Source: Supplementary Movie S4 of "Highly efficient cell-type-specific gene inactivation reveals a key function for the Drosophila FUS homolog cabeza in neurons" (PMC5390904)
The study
The authors test whether placing FRT or LoxP sites around an endogenous gene allows it to be inactivated in chosen cell types, by GAL4-driven FLP or Cre recombinase. The test gene is cabeza (caz), the fly homolog of human FUS, a gene implicated in ALS and frontotemporal dementia. They examine the animals' development, eclosion (emergence of the adult from the pupal case), movement and life span.

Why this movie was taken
It films eclosion in the genotype elav-GAL4>UAS-FLP, in which FLP recombinase is made in all neurons but the caz gene carries no FRT sites. It is a comparison for a separate movie of flies with FRT-flanked caz. The view is an ordinary colour image with no fluorescent marker: eight pupae in two rows of four on a dark background. A faint genotype and speed label appears in the last frame; the speed-up factor is not legible. Frame interval and scale are not given.

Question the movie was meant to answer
What do animals of this genotype do at the time of eclosion, and does anything change in or around each pupal case?

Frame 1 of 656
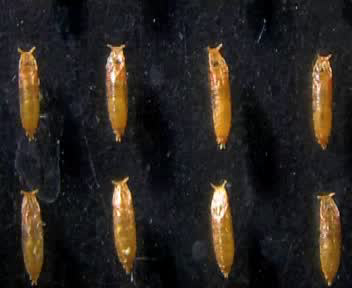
Each of these eight pupae is a developing adult sealed in a puparium, the hardened, tanned cuticle of the last larval stage. The paired anterior spiracles stand out like horns at the head end, and the posterior spiracles mark the tail. Behind the anterior spiracles lies the operculum, a lid bounded by a line of weakness. In wild-type flies, falling ecdysone and the circadian clock set the time of eclosion. Ecdysis-triggering hormone and eclosion hormone then activate a neuropeptide circuit that drives two motor acts. Rhythmic contraction of thoracic muscles expands the ptilinum, a fluid-filled sac on the head, which forces the lid open; coordinated abdominal peristalses then carry the fly out [PMC7225733].

Eclosion therefore tests whether neurons and muscles work together. Here neurons make FLP, but caz has no FRT sites to recombine, so Caz should remain intact. The movie asks whether elav-GAL4 and FLP alone disturb the process.

At the start, all eight cases are closed and no adult has emerged. Reddish patches near the head end of several upper-row animals could be pigmented eyes seen through the case, which would suit late pharate adults, but glare and low resolution leave the exact stage uncertain. One still frame cannot show whether they are moving inside.

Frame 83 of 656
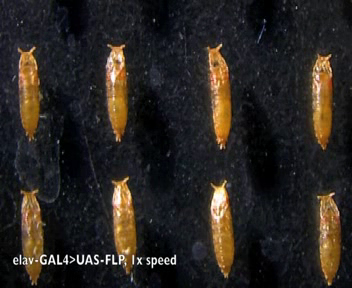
All eight animals stay sealed in their puparia, with every operculum shut and no visible forward shift or contraction of a body. The label now reads "1x speed", so at ordinary video rates this stretch covers only a few seconds. That is too short for the lack of movement to suggest an eclosion defect, since a healthy pharate adult can rest quietly before the motor programme starts.

The red patches are now clearer and keep their place at the sides of several animals in both rows, just behind the pale front of the case. This strengthens the reading that they are pigmented compound eyes, although the gain comes from a sharper image rather than new pigment. The pale region ahead of them is probably the space left when the pupa drew back from the front of the puparium. If so, the heads have not yet pushed forward against the lid, and ptilinum-driven opening has not visibly begun.

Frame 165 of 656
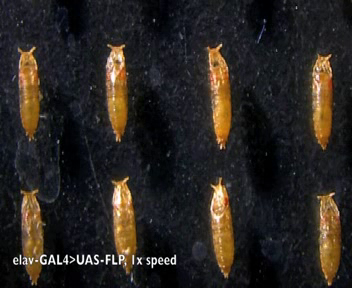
The third animal in the lower row has begun to push its operculum open, the first sign of eclosion. The anterior spiracles are carried on this front part of the case, so they show how it moves. They held steady at first, then one swung forward and inward in a single step at about frame 120, and again a little at about 160, while the rest of the puparium stayed in place. The lid therefore seems to be tilting off its line of weakness, rather than the whole case shifting.

With the second step a red eye becomes clearer just behind the spiracles and a rounded margin appears behind it, so the head probably now fills the front of the case. The force presumably comes from haemolymph swelling the ptilinum, which in other flies depends on rhythmic contraction of thoracic muscles [PMC7225733], though neither can be resolved here. At least this animal, with FLP in its neurons, can start the motor programme. The other seven remain closed and still, as expected if each is released on its own schedule.

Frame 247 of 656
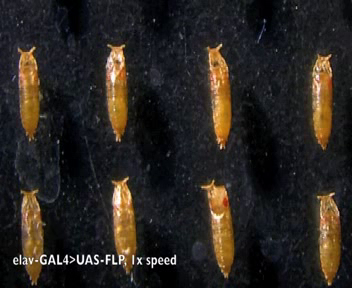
The third animal in the lower row has forced its operculum aside, exposing its head in the mouth of the puparium. The anterior spiracles swing further sideways together in two similar steps, at about frames 187–193 and 205–221, with only a slow creep otherwise. This suggests that the lid resisted, gave way along its seam in stages, and now hangs to one side.

The eye becomes sharply outlined and a broad, blunt, pale surface fills the opening, probably the front of the head with the ptilinum inflated, though the two cannot be told apart here. The rounded margin noted earlier now looks like the rim of the opening rather than part of the head. The eye does not advance relative to this rim, so the fly is opening the case, probably by swelling its head, and has not yet begun to crawl out.

The other seven animals remain sealed, with no visible movement.

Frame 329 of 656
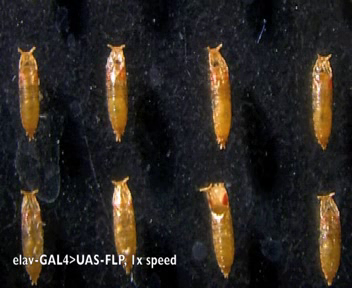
The emerging fly in the lower row pauses and then gives a fresh push, so its effort comes in bouts rather than as a steady advance. Its eye holds nearly the same place until about frame 305. By frame 315 it has moved forward, away from the rim of the case, and the front of the head bulges into the opening. The fly then slips back, losing about half of this gain by frame 329, when the eye still lies ahead of its resting place and the spiracles on the lid have been pushed slightly further aside.

This surge and recoil suit a pulse of haemolymph pressure that swells the ptilinum and drives the head forward. Thoracic muscles could supply it, as they do for ptilinum expansion in other flies [PMC7225733], or the abdomen could; neither is resolved. Both eyes now flank the pale head, and a darker surface shows between them and the rim, perhaps the back of the head or the front of the thorax. The fly has therefore probably begun to move forward through the opening, but its body is still inside.

The other seven remain sealed and still.

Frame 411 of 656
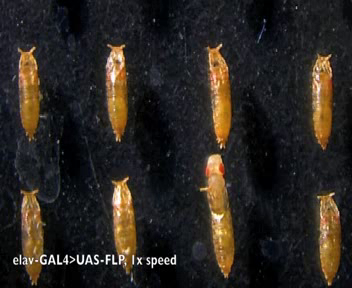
The fly in the lower row is now climbing out of its puparium in a series of thrusts, and by frame 411 its head and much of its thorax are free. The eyes advance between frames 343 and 356, 370 and 384, and 397 and 411, holding almost still in between while the rim and displaced lid stay put. The fly now keeps nearly all the ground it gains, whereas it slipped back earlier, so something probably grips the case between pushes, perhaps the abdomen braced against its wall.

The darker surface behind the head is now clearly the dorsal thorax, settling the earlier uncertainty. Its pale tan colour suits cuticle not yet fully tanned, still pliable enough to squeeze through. The blunt pale bulge ahead of the eyes is probably the inflated ptilinum. Repeated thrusts imply working rhythmic motor output and abdominal muscle in this FLP-expressing animal, though the abdomen remains inside.

The other seven stay sealed.

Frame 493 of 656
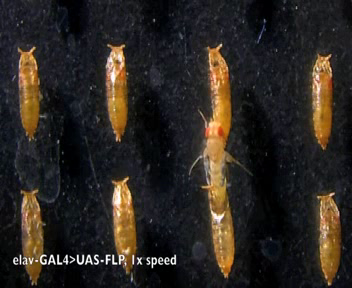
The emerging fly keeps thrusting in a regular rhythm, then frees its legs, after which its exit speeds up. Three more thrusts begin at about frames 421, 443 and 465, one every 22 frames or so. Before each, the head slips back by about half of the previous gain, so whatever held the body between earlier pushes now holds less well, perhaps because less of the fly is left inside to brace. Small knobs at the front of the head, probably antennae, vanish behind a smooth swelling as each thrust gets under way and reappear during the slips. The ptilinum therefore probably inflates in time with the thrusts. Coordinated, rhythmic abdominal peristalses are what wild-type flies use to leave the puparium [PMC7225733], and this regular pumping suits them, though the abdomen cannot be seen working.

A first foreleg appears beside the head by frame 457 and bends outward by 467. By 479 legs reach out on both sides, one stretched ahead of the head. By 493 the whole thorax and the front of the pale, segmented abdomen are clear of the displaced lid, and the head overlaps the neighbouring puparium's tail, which the forelegs may be gripping. Free limbs can add traction to the thrusts.

The narrow, translucent strips along its flanks are probably wings still folded; in other flies they expand only after emergence. By the end the bulge ahead of the eyes stays short, perhaps because the ptilinum is retracting or the head has tilted. The hind abdomen remains inside, and the other seven stay sealed.

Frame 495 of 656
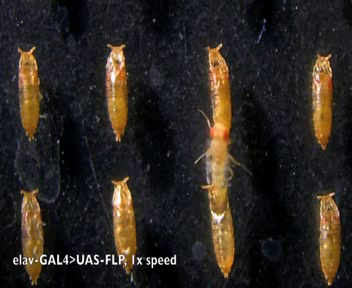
The emerging fly swings its head and thorax sideways without gaining ground, using its freed legs while its hind abdomen stays held in the puparium. In just two frames, a fraction of a second if "1x speed" is real time, the head shifts across the neighbouring puparium's tail by about a quarter of a case width and slips back very slightly. The rim and displaced lid do not move, so the body is pivoting about the trapped abdomen.

The leg tip reaching ahead along the neighbour's case stays nearly fixed while the head moves, which fits the earlier guess that this leg is gripping. One side leg also keeps its tip in place, while the opposite one draws its tip forward, and a bent leg, probably a hind leg, now stands clear of the flank. The legs are therefore moving independently, perhaps in search of footholds, though a passive swing could contribute. The head and thorax are blurred by motion, so any small advance is uncertain. The other seven animals remain sealed.

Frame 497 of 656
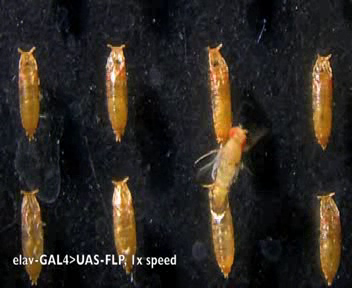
The emerging fly swings its whole front end off its neighbour, bending where its abdomen leaves the case. In no more than two frames its head moves from over the neighbouring puparium's tail to beside it, tilting head and thorax about a quarter of a right angle. The eyes stay about as far from the rim, and the lid hardly moves, so this is a turn, not an advance, with the hind abdomen still held. Soft, untanned abdominal cuticle probably lets the body flex this sharply.

The leg that reached along the neighbour's case is no longer there, so any grip has been released, and that leg may only have been resting on it. Faint smears beside the head and between the legs on the opposite side are probably limbs sweeping too fast to resolve. The fly may be seeking new footholds or working its abdomen loose; either way, trunk and legs move vigorously in this FLP-expressing animal. The other seven remain sealed.

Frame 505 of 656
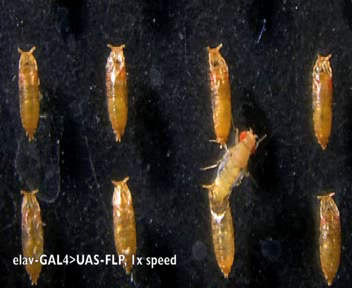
The emerging fly finishes its swing and then holds still, braced on spread legs. Between frames 497 and 500 its head and thorax tilt a little further from the neighbouring puparium. From then to frame 505 trunk and legs keep almost exactly the same pose, and the eyes are no farther from the rim, so the hind abdomen is still held. Such pauses between bursts fit the intermittent effort seen earlier, perhaps while the fly regains footing or rebuilds pressure.

The smears beside the head and flank have settled into distinct legs, confirming that they were limbs in rapid motion. One foreleg now points ahead on each side of the head, and another leg appears to lie across the neighbour's tail. The loss of contact noted before was therefore brief, or was hidden by motion blur. The strips along both flanks remain narrow and crumpled, as expected of unexpanded wings. The other seven remain sealed.

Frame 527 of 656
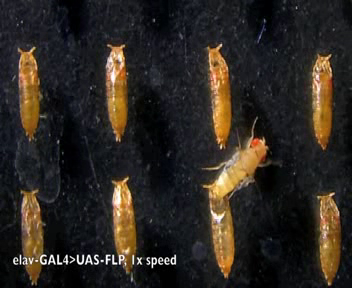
The emerging fly rests briefly, then resets its legs one after another and swings further from its neighbour, still hinged at the mouth of its puparium. Head, trunk and legs barely move until about frame 512. By 516 the leg lying across the neighbour's tail has lifted away. By 520 the foreleg on the opposite side has swung out sideways, and by 523 the other reaches ahead of the head. The body then tilts most between 523 and 527.

This order suggests that the fly gives up old footholds before it turns, with separate control of each leg, although whether the legs drive the turn is unclear. The eyes gain almost no distance from the rim, so something still holds the abdomen. The visible abdomen narrows toward the opening and the case behind looks largely see-through, so perhaps only its tip remains inside. The wings stay folded, and the other seven animals remain sealed.

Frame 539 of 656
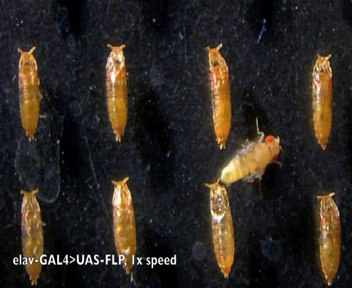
The fly slips its abdomen out of the puparium, completing eclosion apart from possible contact between its tip and the displaced lid. It scarcely advances until frame 533; by 535 the abdomen has left the opening, and by 539 its rounded end lies beside the anterior spiracles, with the empty front of the case visible behind. This quick release after a long hold supports the earlier guess that only the tip was still caught.

The leg reaching past the head keeps its tip almost fixed while its base moves forward and the leg bends, so it may be gripping the substrate and helping to pull. The hind leg stretched out behind on the same side sweeps away as the body comes free, so it may have pushed off. A dusky patch in the abdominal tip could be meconium showing through pale cuticle. The wings remain crumpled. This animal can therefore eclose with FLP in its neurons; the other seven stay sealed.

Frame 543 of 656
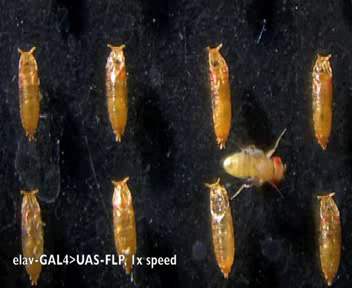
The fly breaks its last contact with the puparium and turns on its own legs, so eclosion is now complete. By frame 540 the leg beyond the head has given up its old foothold and swung forward, while a leg on the opposite side, probably a hind leg, reaches back to the edge of the empty case. That leg's tip then stays almost fixed to frame 543 as the head swings away from the upper row and the abdomen swings the other way, clear of the lid. The body therefore pivots about its middle, no longer about a trapped tail, which suits legs planted on both sides and pushing against footholds, though their forces cannot be seen.

The fly looks shorter and plumper than when it was being drawn out only because it now lies across a picture that is stretched along the length of the cases. Allowing for this, its body length changes by no more than about 5%, so nothing here shows the abdomen contracting or recoiling. The wings remain folded, and the other seven animals stay sealed.

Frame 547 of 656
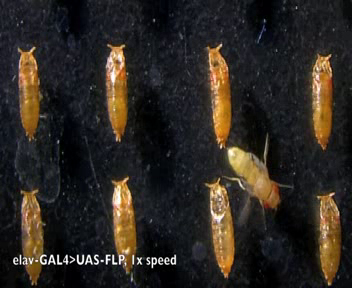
The newly emerged fly keeps turning the same way, stepping as it goes, and its head now points into the gap beside its empty case. About half of the turn comes between frames 543 and 544, while the hind leg keeps its tip at the case edge. By 547 that tip has moved up beside the displaced lid's spiracles. The long leg on the opposite side does the reverse: it shifts first, then keeps its tip nearly still as the body swings. Some legs therefore probably bear load while others move, and a smear beside the thorax is probably a leg in mid-swing. These few frames cannot establish a regular walking gait.

The body again looks longer and slimmer, but only because it is turning back toward the direction in which the picture is stretched. The wings stay folded, and the other seven animals remain sealed.

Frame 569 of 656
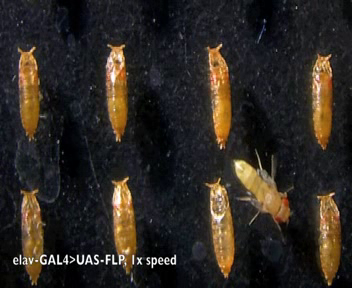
The newly emerged fly stops turning, resets its footing and then takes its first clear step away from the empty case. Its heading stays almost constant. The earlier smear on the case side settles by frame 551 into a placed leg, probably a middle leg, and by 558 a hind leg stands out beside the opposite flank. The trunk creeps only slightly until 565, then moves forward more decisively by 569.

During that step the foreleg and middle leg on the side away from the case keep their tips almost fixed, as does the case-side middle leg, which had stepped forward just before. The case-side hind leg leaves the lid while the foreleg ahead of it reaches forward. This strengthens the idea that some legs bear load while others swing, though one step cannot show the alternating tripod known from walking flies. The wings remain folded; in other flies, walking to a perch commonly precedes expansion. The other seven animals stay sealed.

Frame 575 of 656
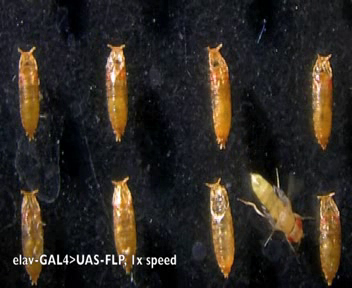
The newly emerged fly turns its first step into continuous walking, covering about a quarter of its body length away from the empty case by frame 575, on an almost constant heading. The trunk moves on without stopping, although it slows to about half speed between 571 and 573, unlike the earlier bursts separated by full pauses.

On the side away from the case, the middle leg and foreleg reach new footholds by frame 571 while both hind tips stay put behind. The case-side middle leg blurs at 571 and is placed further ahead by 572. From 572 to 575 both case-side rear legs and the opposite foreleg hold nearly still, while the far hind leg and case-side foreleg move forward and a smear marks the far middle leg, probably in swing. Stance and swing therefore pass between legs, implying working sensorimotor and motor circuits in this FLP-expressing fly. The planted set is not a textbook tripod, perhaps because walking is just starting.

The wings remain folded, and the other seven animals stay sealed.

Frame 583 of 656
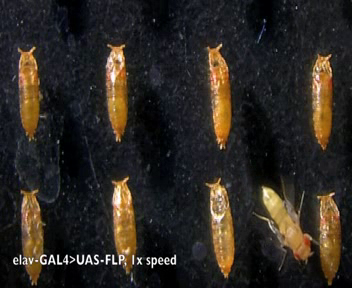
The newly emerged fly keeps walking, and its middle and hind legs now alternate in diagonal pairs, closer to the tripod pattern known from other flies. By frame 576 the case-side hind leg has reached a new foothold and the far middle leg has settled out of its smear, while the case-side middle and far hind tips stay fixed. By 583 the roles have reversed: the case-side middle leg has stepped ahead and the far hind leg blurs in swing, while the first pair stays planted. Such alternation implies working coupling between the leg motor circuits on the two sides. The forelegs are too faint to assign, and one exchange cannot establish a stable gait.

The body gains roughly a quarter of its length, but almost stands still between 576 and 579, so progress is less even than before, unless video frames are repeated. One foreleg reaches toward the neighbouring puparium, perhaps touching it. The wings remain folded, and the other seven animals stay sealed.

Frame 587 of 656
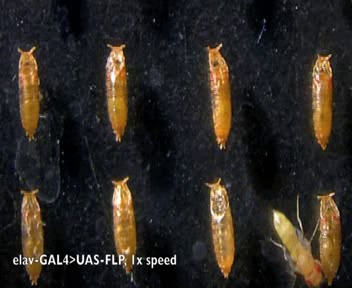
The newly emerged fly walks on along the same heading, and its middle and hind legs complete a second diagonal exchange, which makes the tripod-like alternation more convincing. By frame 584 the far hind leg has settled out of its smear into a foothold, and the far middle leg has already stepped ahead to the edge of the neighbouring puparium, while the case-side hind leg blurs in swing. The case-side middle leg holds still through this change. By 587 the case-side hind leg is placed further forward, and both far tips have stayed put as the trunk moved past them.

The body gains roughly a third of its length, nearly half of it in the first frame. The far foreleg's tip held at the neighbour's edge until 584, so it was probably touching the case, and the head now presses against or overlaps that case. The neighbour shows no shift or response. The wings remain folded, and the other seven animals stay sealed.

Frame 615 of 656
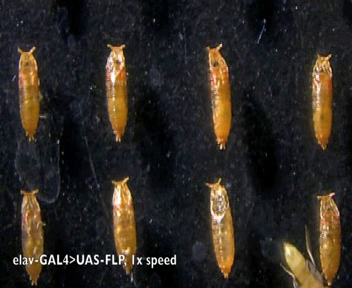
The newly emerged fly slows and changes heading as it passes its neighbour, then walks on toward the edge of the field. By frame 592 its trunk has swung nearly parallel to the neighbouring puparium, and its head has all but left the view. It makes little progress until about 599, tilts back toward its former heading by 601, when an eye comes back into view beside the neighbour's tail, then moves forward again in short advances. In all the abdomen advances by about two-fifths of a body length, more than a third of that after 609. The temporary turn suits steering around a touched obstacle, though a self-driven turn is equally possible.

The hind leg beside the neighbour steps forward by 592, then keeps its tip nearly fixed to the end while the abdomen moves past. The middle leg on that side rests at the case edge until about 603, then steps forward and lies across the neighbour's surface from 607 to 611, so the fly now probably uses that case as a foothold. The opposite hind leg shifts forward by 611. This sustained stance strengthens the load-bearing interpretation, but the quick diagonal exchanges have not continued as a steady gait. The other seven animals remain sealed, with no visible response from the touched neighbour.

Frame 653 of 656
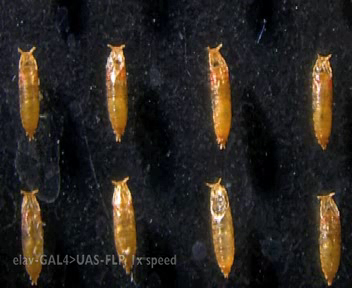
The newly emerged fly walks out of view across its neighbour's tail, ending a sequence that ran from opening the lid to free locomotion. It speeds up after its slow passage beside the neighbour. By frame 617 a leg has been placed on the far side of the neighbour's tail, so the fly straddles the obstacle it had turned along. By 621 only this leg and the abdomen's end remain in view, by 628 just a pale trace at the neighbour's tail, and by 634 nothing. This renewed progress suggests that the earlier slowing was temporary, not a failure of leg motor output.

The fly leaves behind a hollow puparium, with its lid still displaced and spiracles askew. The stiff, tanned case keeps its shape without the animal inside. Wing expansion and cuticle tanning were not filmed.

The other seven remain sealed and still, probably awaiting their own release, though their viability cannot be judged. One success shows that neuronal FLP, with caz lacking FRT sites, is compatible with eclosion and walking. It cannot give an eclosion rate, and this brief clip cannot exclude subtler effects.

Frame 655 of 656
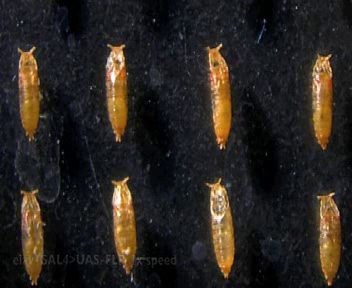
The seven remaining animals do not visibly change over these two frames: each stays sealed, with its operculum shut and the anterior spiracles in place, and only the caption fades. Where eye pigment can be seen through the case, it still lies behind the pale front region, so no second head has visibly pushed toward its lid. At "1x speed" this is a fraction of a second, far too short to reveal a delay or failure to eclose. The resting animals probably have not yet started the eclosion motor programme, though small internal movements would not be resolved.

The empty puparium also holds its shape, with the lid still aside, and the emerged fly does not return to view. The movie therefore ends with one animal seen to eclose and walk away, and the fate of the other seven unknown.

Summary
Eclosion couples neuropeptide-triggered motor output to hydraulic pressure. In other flies, rhythmic thoracic-muscle contraction expands the ptilinum, which forces the operculum open, and coordinated abdominal peristalses then carry the fly out [PMC7225733]. The label says 1x speed, but without a frame rate only frame numbers are secure. The picture is stretched along the cases, so apparent changes in the fly's shape as it turns are not real.

All eight animals begin sealed. The third in the lower row first shifts its lid at about frame 120 and, after further steps near 160, 190 and 205–221, exposes its head. It then advances in a series of thrusts from about 305. The first loses more than half its gain, the next two keep most of theirs, and from 411 to 465 about half of each gain is lost again. Legs appear from about 457, and the fly swings and resets footholds while its abdomen stays held. The abdomen slips out at 533–539 and last contact breaks by 540. The fly turns, walks from about 565, slows beside its neighbour (589–599) and leaves view across its tail by 634. Its pale cuticle and crumpled wings suit a newly emerged adult. The other seven stay sealed throughout.

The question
The movie answers this partly. It clearly shows that an elav-GAL4>UAS-FLP animal can open its puparium (frames 120–221), push out (305–493), free its abdomen (533–539) and walk away (565–634), leaving a hollow case. Neuronal FLP with caz lacking FRT sites is therefore compatible with eclosion and early walking. FLP activity and Caz levels are not shown.

The other seven cases show no visible change from frame 1 to 655. The clip is too short to call this a delay or failure, since their stages may differ. In the companion movie of FRT-flanked caz, shown at 8x speed, one of eight animals opens its lid and pushes out its head and thorax, but is still caught by the abdomen, bent over, at the end. The contrast suits a late failure to get free, but one emerging animal per movie cannot give an eclosion rate or exclude mild effects here.

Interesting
First, thrusts begin at about frames 305, 343, 371, 397, 421, 443 and 465, so the interval shortens from nearly 40 frames to about 22 and then holds. The front of the head swells in time with the later thrusts. This could be a rhythmic motor programme that speeds up as the body comes free. Confidence is high for the rhythm in this animal, low for the cause. Tracking many flies with muscle calcium imaging would test it.

Second, middle and hind legs exchange in diagonal pairs at 576–587, soon after release. Walking circuits may be ready at emergence, with coordination settling over the first steps. Confidence is moderate for the exchanges, low for maturation. High-speed footfall tracking in many flies, from emergence onward, would test it.

Third, the lid is pushed furthest aside at about 335–413, starts to swing back by 497, when the fly bends away from it, and has recovered roughly half its displacement soon after the abdomen leaves (about 541). It then stays put. The lid may be held by an elastic hinge that springs back as the load is removed. Confidence is high for the partial return, low for the mechanism. Deflecting lids of empty cases and imaging the seam would test it.

